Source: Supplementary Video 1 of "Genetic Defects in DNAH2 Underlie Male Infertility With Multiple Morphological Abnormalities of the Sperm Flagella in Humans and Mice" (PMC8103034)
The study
DNAH2 encodes a heavy chain of the inner dynein arm, a motor complex of the axoneme, the microtubule core of the sperm tail. The authors study a family with infertile men and mice carrying a CRISPR/Cas9 deletion of Dnah2 exons 25-28, predicted to cause a frameshift, and examine the sperm of these mice.

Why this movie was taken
To record the form and movement of live sperm from homozygous Dnah2 mutant males (the genotype symbol is garbled in the caption; the text makes it homozygous). Non-capacitated sperm, released from the cauda epididymis, are in HS medium at 37 °C. Transmitted light, greyscale, with no fluorescent marker; one field between black side bars, with no control panel. Recorded for 4 s at 100 frames per second; the file holds 119 frames, so frames were probably dropped (about 34 ms apart if it spans the full 4 s). No clock or scale bar.

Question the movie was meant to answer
What do sperm from these mutant males look like, and how, if at all, do they move?

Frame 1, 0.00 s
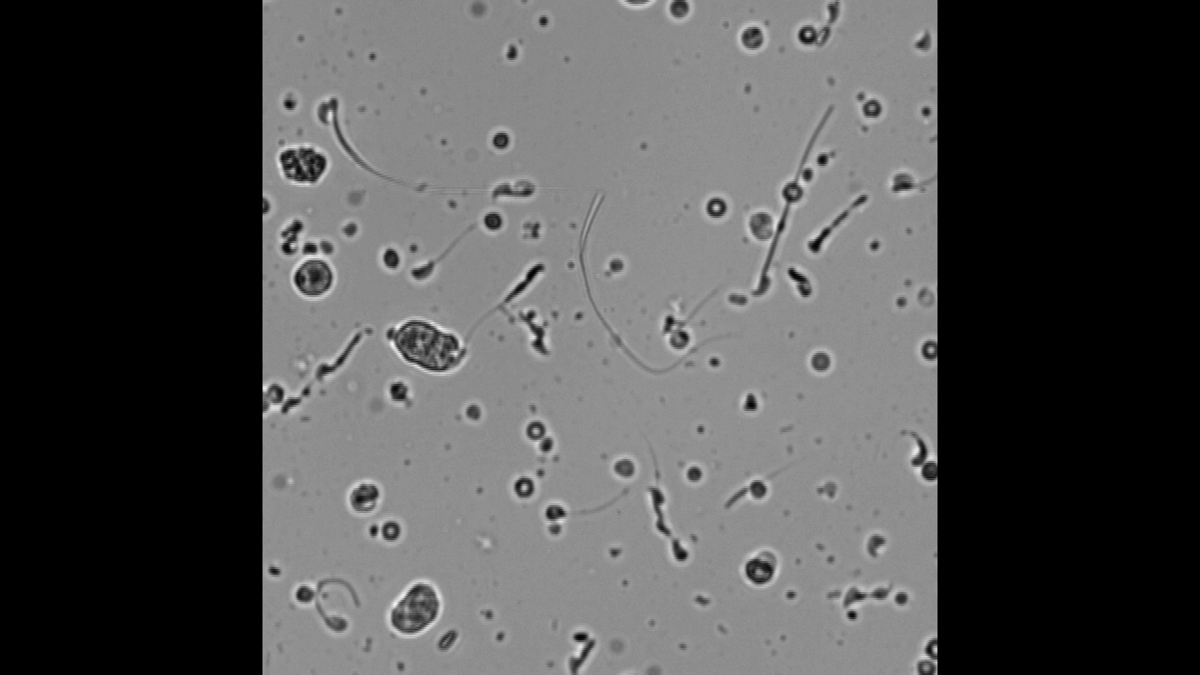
Mouse sperm have a hooked head, a midpiece sheathed in mitochondria and a long, tapering principal piece, all built around the axoneme. Axonemal dyneins use ATP to slide neighbouring microtubule doublets, and restraints within the axoneme turn sliding into bending. Outer arms mainly add power and beat frequency, while inner arms, which include DNAH2, help set bend shape. Normal non-capacitated cauda sperm would beat fairly symmetrically and swim forward, so this recording tests whether mutant tails can form and propagate bends.

Tail architecture already looks badly disturbed. Few cells show a long flagellum: one near the large granular cells has a stout, curved first half, about five head lengths long and so probably midpiece plus the start of the principal piece. Beyond a small kink, this tail continues as several fine parallel lines, which could be fraying or diffraction. A long central tail, with no clear head, looks forked at one end, with the same ambiguity. Many others carry short, thin stubs, thick beaded segments, or a tail bent back into a hook. This suggests failed assembly or breakage of the flagellum, beyond a missing motor. The small round bodies are probably shed cytoplasmic droplets, and the large granular cells may be immature germ cells or leukocytes. A single frame cannot show motility, and there is no control here.

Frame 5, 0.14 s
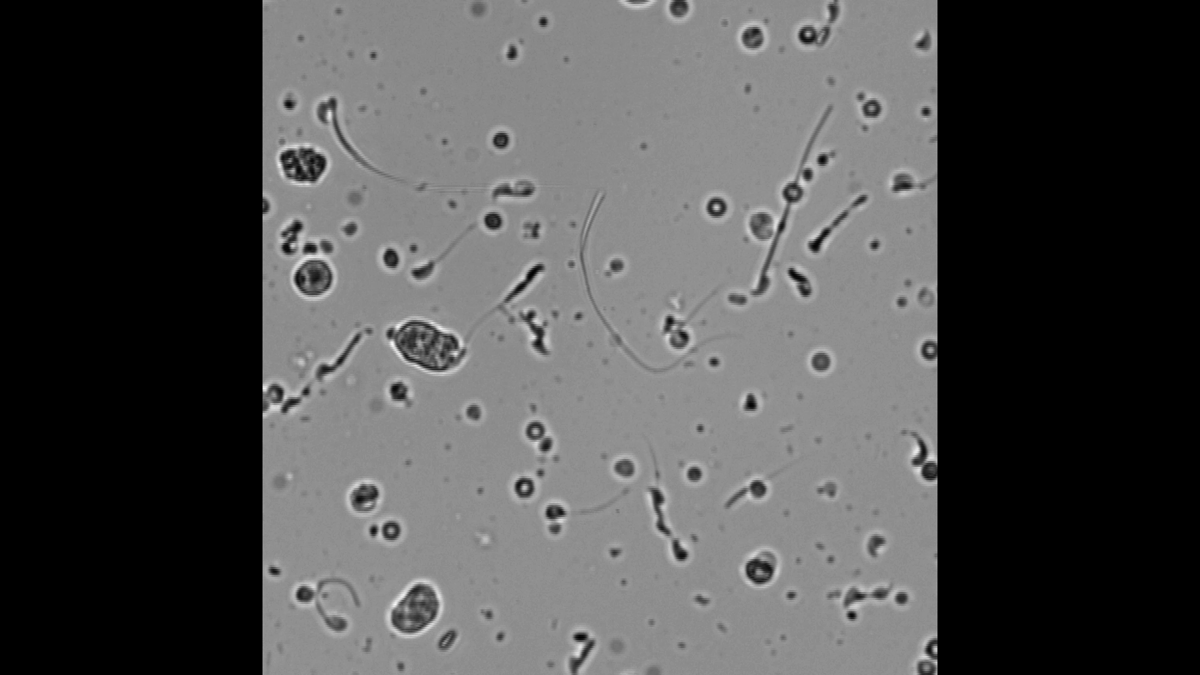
Two mutant sperm tremble while the rest hold nearly still, and no tail passes a bend along its length or swims. In the long-tailed sperm with the stout tail, the stout part bows toward its outer side and then flattens within about 0.1 s, over roughly an eighth of a head length, and its head end rocks the opposite way. The straight sperm with a round body on its tail also flexes, its ends moving against its middle by less than half as much. The granular cells stay fixed, so the whole field is not shaking.

Normal mouse sperm in HS medium beat about four to five times a second (PMC4354980), so 0.14 s covers only about half a beat, but a normal tail would already sweep widely. Weak residual dynein activity could explain the trembling, although a few frames cannot yet exclude passive motion.

The long central tail keeps its curve to within a slight sway, the hooked-back tail stays hooked, and the stubby cells hold their shape. A fixed curve does not require working motors, since it could be set by faulty assembly or by rigid doublets and outer dense fibres. Stillness in these cells cannot distinguish lost dynein function from structural damage, ATP shortage or cell death.

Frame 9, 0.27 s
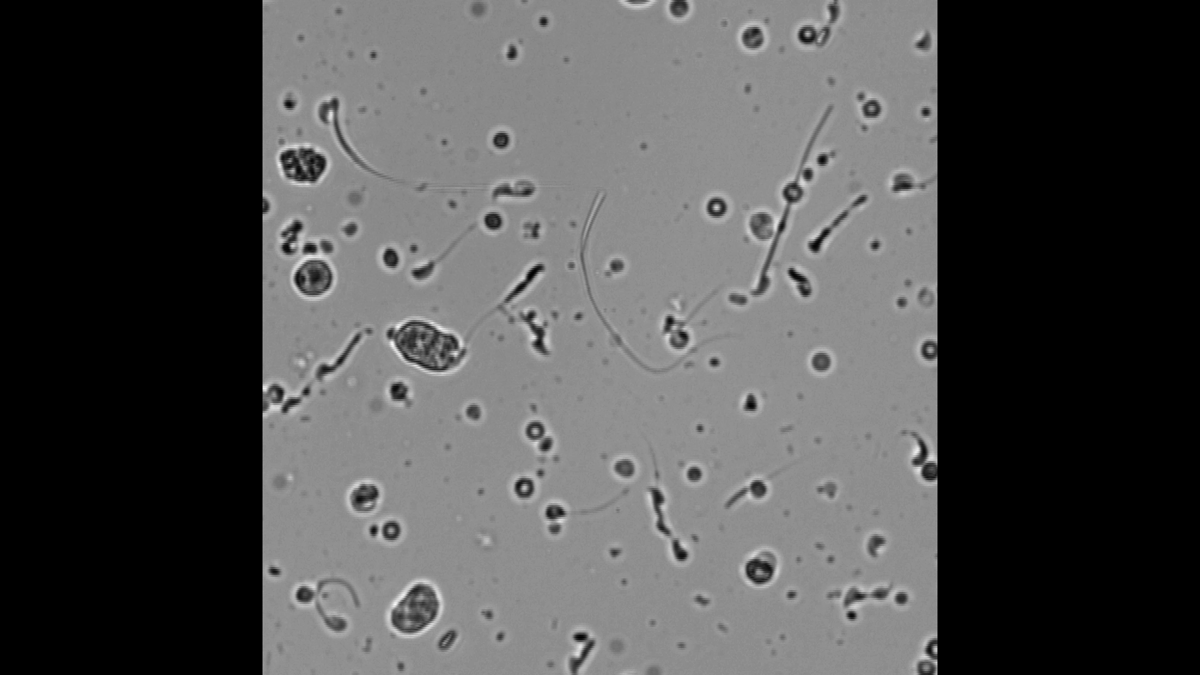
The trembling continues without becoming a beat: no tail propagates a bend and no cell advances over 0.27 s, about one beat of a normal sperm in this medium. The stout tail reverses twice in the last four frames, with its head end moving against its middle. The straight sperm again flexes with its ends opposed to its middle. Opposed movement of this kind means that the tail itself is bending, which drift or tilting of a whole cell would not produce.

Tail length alone cannot explain the missing beat, because the long central flagellum makes only a slow, small sway. Attachment of the head alone is a poor explanation, since mouse sperm tethered to glass by the head still beat (PMC8159377), but a tail stuck along its length could be held.

In the two trembling cells, some doublet sliding is probably occurring without the coordination to carry a wave, either because inner-arm loss has disrupted the motor system or because the tails were built defectively. In the other cells, death or ATP shortage remains possible without a viability test or ATP reactivation.

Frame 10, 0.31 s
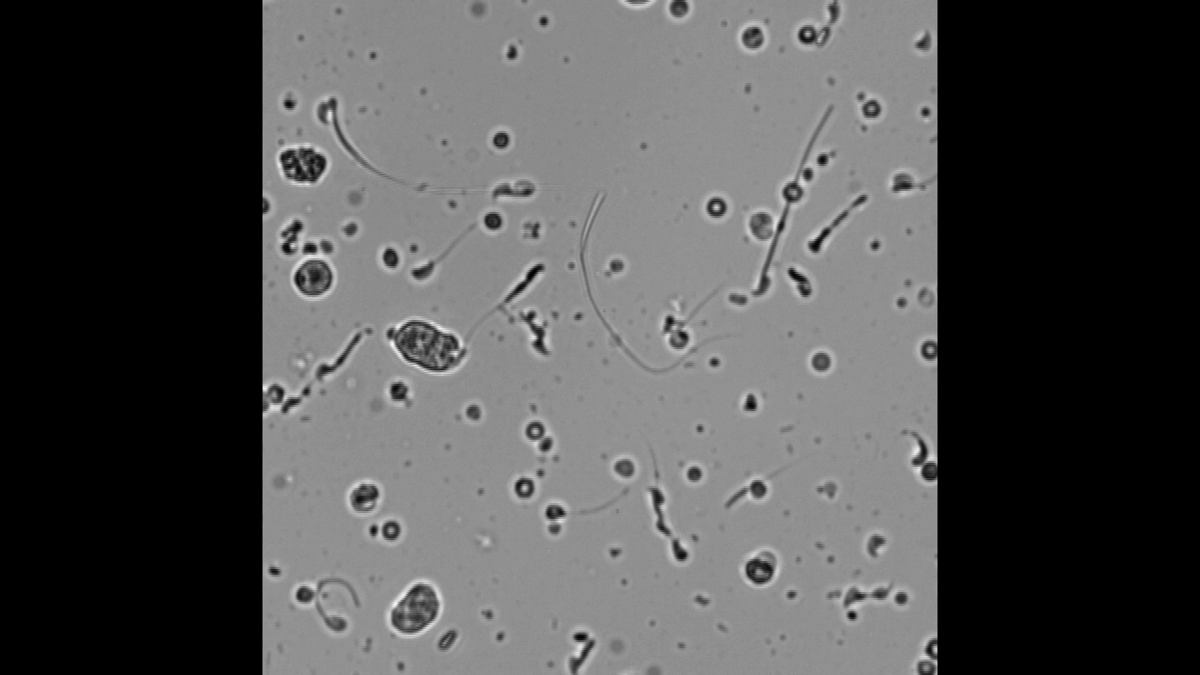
The stout-tailed sperm flattens its curve within a single 34 ms step, while most other mutant flagella stay still. The middle of its stout part moves toward the inner side of the curve by nearly a tenth of a head length, and its head end swings the other way, toward the outer side. The kink further down stays in place and no travelling bend appears. The straight sperm changes shape slightly in the same step.

Such a fast change fits poorly with passive motion. Flow would carry neighbours along, yet the bodies around this cell hold their positions, and heat should bend a stiff mammalian sperm tail very little. Probably a few dyneins still slide doublets locally, perhaps outer arms or the remaining inner arms, without the coordination needed to propagate a bend. Strain through the damaged tail, or a held point at the kink, could also damp the motion.

If so, this cell has some ATP and is not dead, so its failure would lie in the axoneme.

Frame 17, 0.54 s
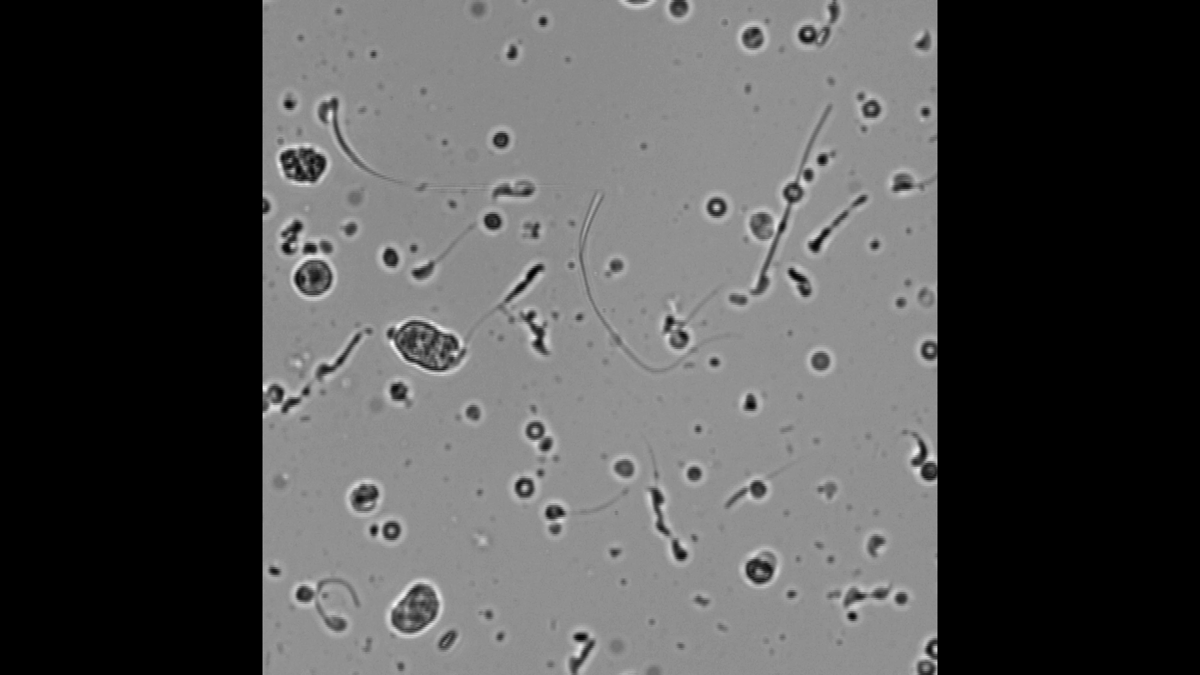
The two trembling mutant sperm keep flexing in place, and no tail propagates a bend or carries its cell forward. More than half a second has now passed, about two beats of a normal sperm in this medium. The stout tail bows outward again from its flattened shape, flattens once and bows back, so it ends more curved than it began. The straight sperm flexes by a similar pattern at smaller size.

This repeated reversal supports the reading that dyneins in these two cells still slide doublets, so both probably retain some ATP. The flexing stays locked to the same places, as a standing rather than a travelling bend, which fits sliding that is generated but not coordinated along the axoneme.

The long central tail moves differently, swaying slowly and smoothly by less than a tenth of a head length, as a passive filament with a free end might. The stubs and hooked tail show no such flexing. Lost motility is shared by long and short flagella, which fits a defect in the axoneme across the population, although widespread death among the still cells remains possible.

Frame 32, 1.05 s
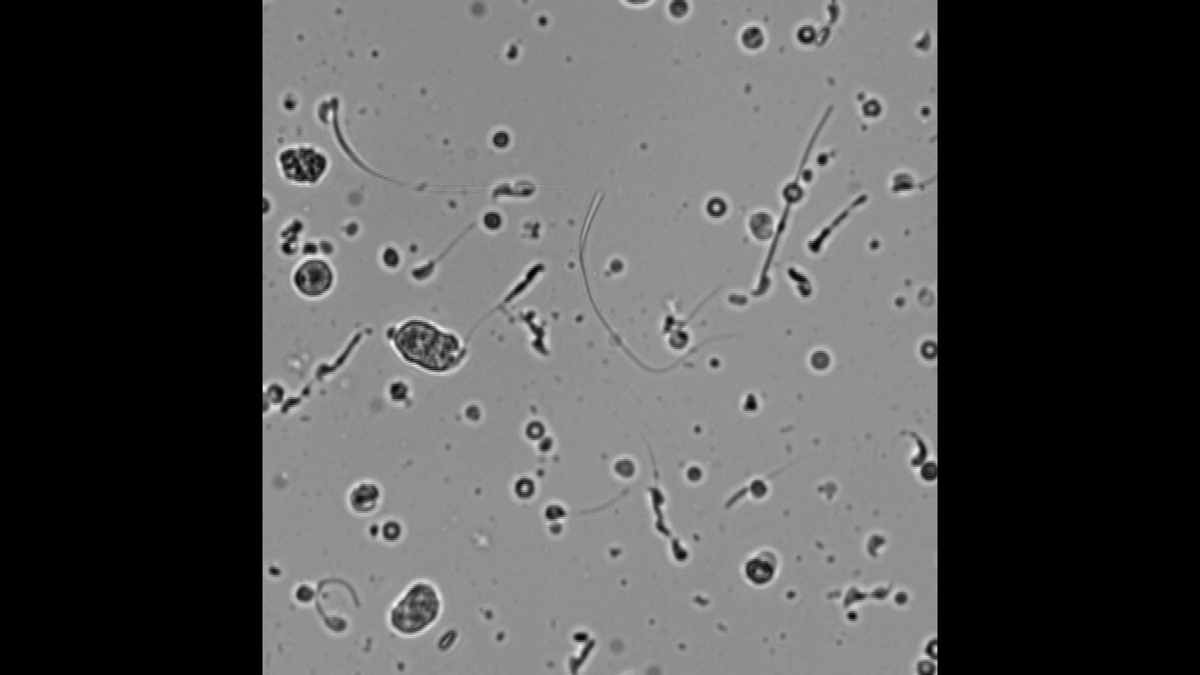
The stout-tailed and straight sperm go on trembling past one second, though still without a beat. The stout tail reverses about five times in this half second, with a quieter spell in the middle, and the straight sperm about as often. No flagellum sends a bend toward its tip, and no cell advances, although normal sperm in this medium would have beaten about twice.

The long central tail keeps its arc overall but sways once to one side and back at its forked end, slowly and smoothly. The smallest free bodies also shift gradually and in differing directions, as in Brownian motion or weak flow. The trembling is unlike these movements because it changes direction within a frame or two.

Dynein-driven sliding therefore seems present in a few tails but too weak or too poorly coordinated to build a wave. The malformed flagella make an assembly defect a likely contributor. In the motionless majority, stillness cannot exclude dead or ATP-depleted cells.

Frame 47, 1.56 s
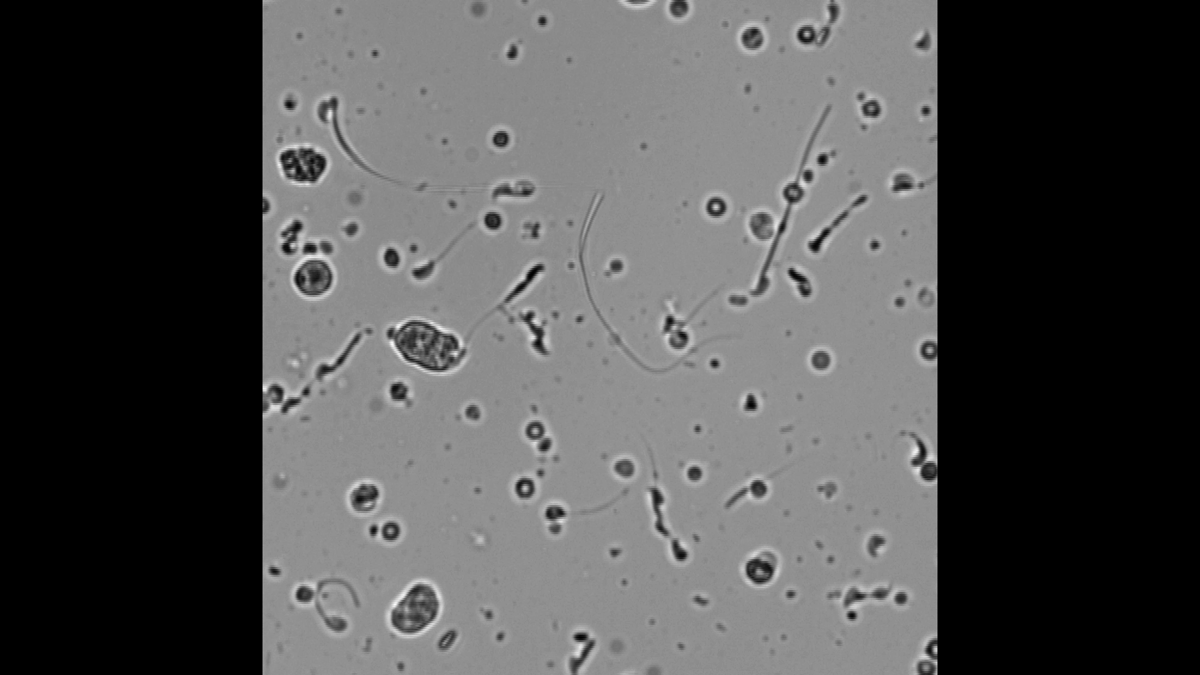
The two trembling sperm keep flexing on the spot, and still no tail propagates a bend or carries its cell. The stout tail reverses about seven times in this half second, with the head end always rocking against the middle. Dropped frames make the true rate uncertain, but they are unlikely to hide a full beat, because sampling a beating tail at different phases would show it in widely different shapes.

The fine free end of the long central flagellum is informative. The outer dense fibres thin out and end before the tip of a mouse tail, so if this is the distal end, it should be the part that bends most easily, yet it holds its line. No active bending is apparent there.

The straight sperm flexes rather than drifts: its two ends move together against its middle. The round body partway along its tail moves with the tail at every step, so it is probably attached, and could be a retained cytoplasmic droplet, a sign of incomplete maturation.

A travelling beat is therefore absent in both long and short tails, while local flexing persists in two of them.

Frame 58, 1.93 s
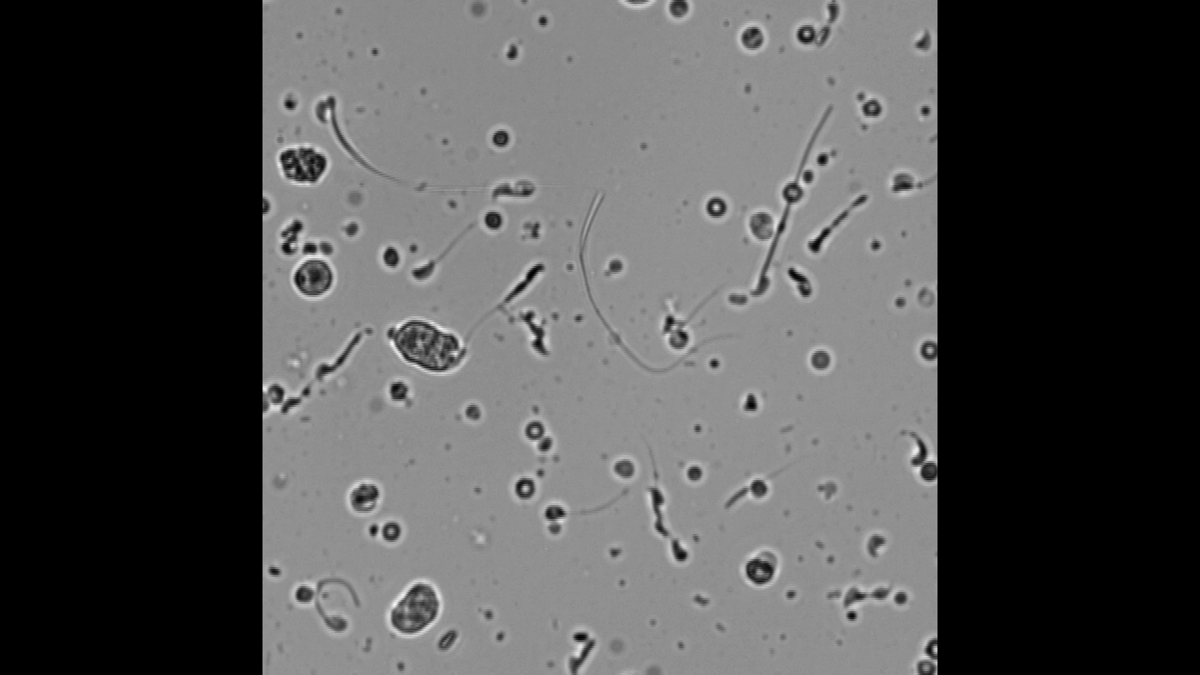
The stout-tailed sperm trembles a little more strongly and still makes no beat. Its middle reverses about six times in this interval instead of holding steady, and its head end rocks in opposition. The head end has also begun to creep toward the outer side of the curve, a slow change on top of the trembling. The kink further down stays in place, so the fast motion forms a standing bend between head and kink.

The mouse midpiece is stiff, with thick outer dense fibres inside its mitochondrial sheath, so thermal forces alone should bend it very little. A floppy tail would be moved further by heat but would wander slowly, because viscous drag limits how fast it relaxes. Fast and sizeable flexing together favour residual dynein activity, too poorly coordinated to travel.

The straight sperm flexes as well, so this cell is not alone. All the other flagella, long and short, remain without either trembling or a beat, apart from the slow sway of the long central tail.

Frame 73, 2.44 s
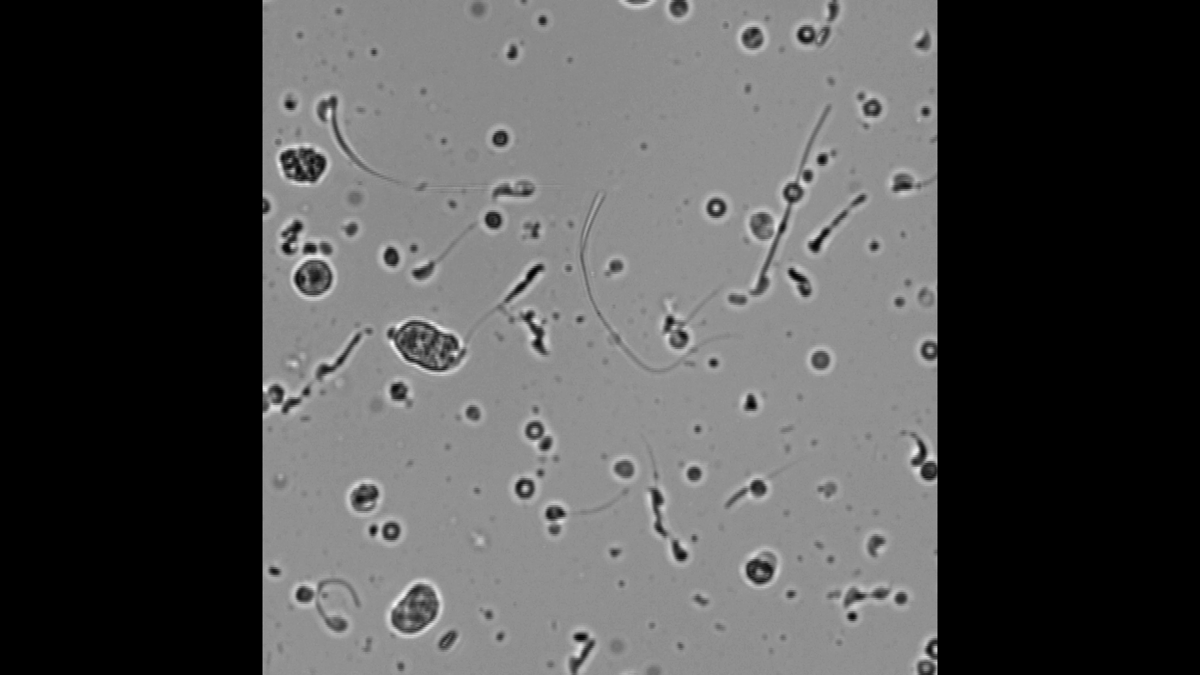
The stout-tailed sperm now trembles most vigorously: its middle changes direction in most successive frames, over nearly a fifth of a head length, yet no bend travels and the cell does not move off. Each outward bow of the middle is matched by an inward rock of the head end, and each flattening by the reverse. The principal piece beyond the kink shifts faintly along with it, so the motion reaches that far but hardly bends it.

The straight sperm also flexes strongly in this interval. Its free end and its head move together against the middle of the tail, which fluid drift cannot produce, and the cell lying beside it is nudged very slightly at the same moments. That is the behaviour expected of a tail pushing on its surroundings.

Both cells therefore probably have ATP and some working dyneins. Missing from both is the phase lag along the tail that would turn flexing into a propulsive wave. The remaining sperm generate no beat, and the slow sway of the central tail continues.

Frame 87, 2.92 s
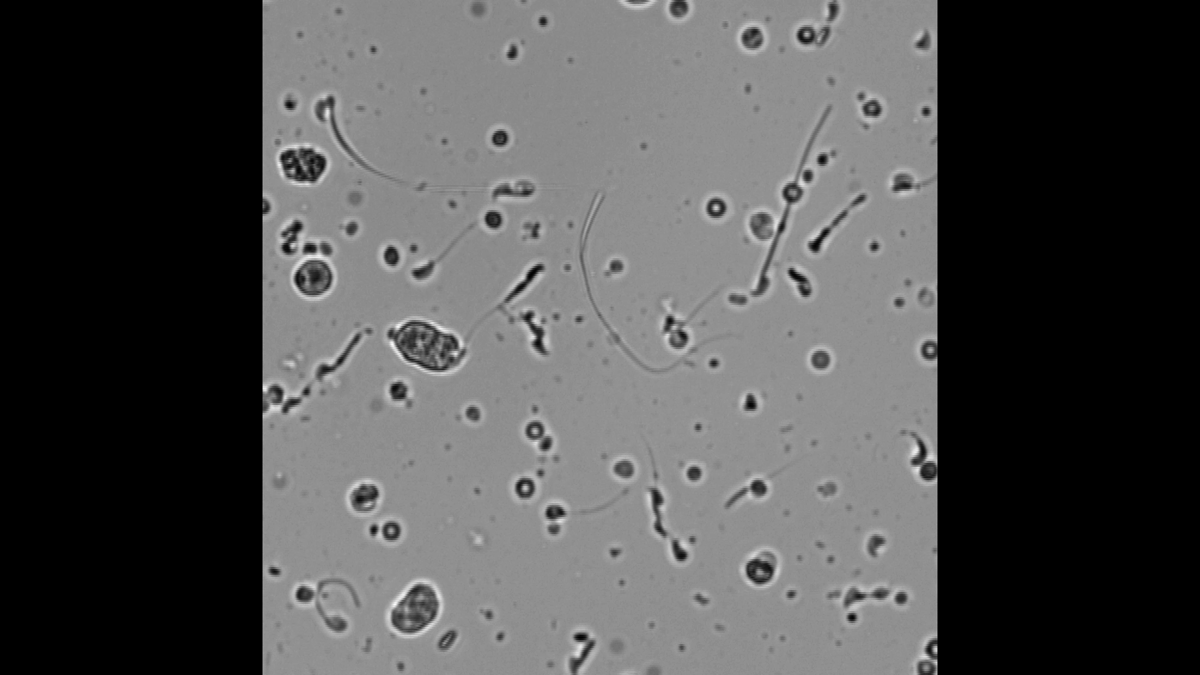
The two active sperm go on flexing, and still none of the mutant sperm produces a travelling beat. The middle of the stout tail reverses about six times in this half second and ends flatter than it began, while its head end rocks against it and continues to creep outward. The straight sperm reverses about five times with its ends against its middle. These reversals are faster than the four to five beats a second of normal mouse sperm in this medium (PMC4354980), but very small and confined to a standing shape.

A loosely held, inert tail should wander smoothly around its rest position, as the long central flagellum does. The stout and straight tails instead jump from frame to frame, which keeps residual dynein activity as the better reading, although this movie cannot test it with ATP or a dynein inhibitor. Bending that begins but does not propagate points to a fault in coordination along the axoneme.

The stubs and the hooked-back tail keep their shapes. The lack of propagated bending across the whole field persists, with viability of the still cells untested.

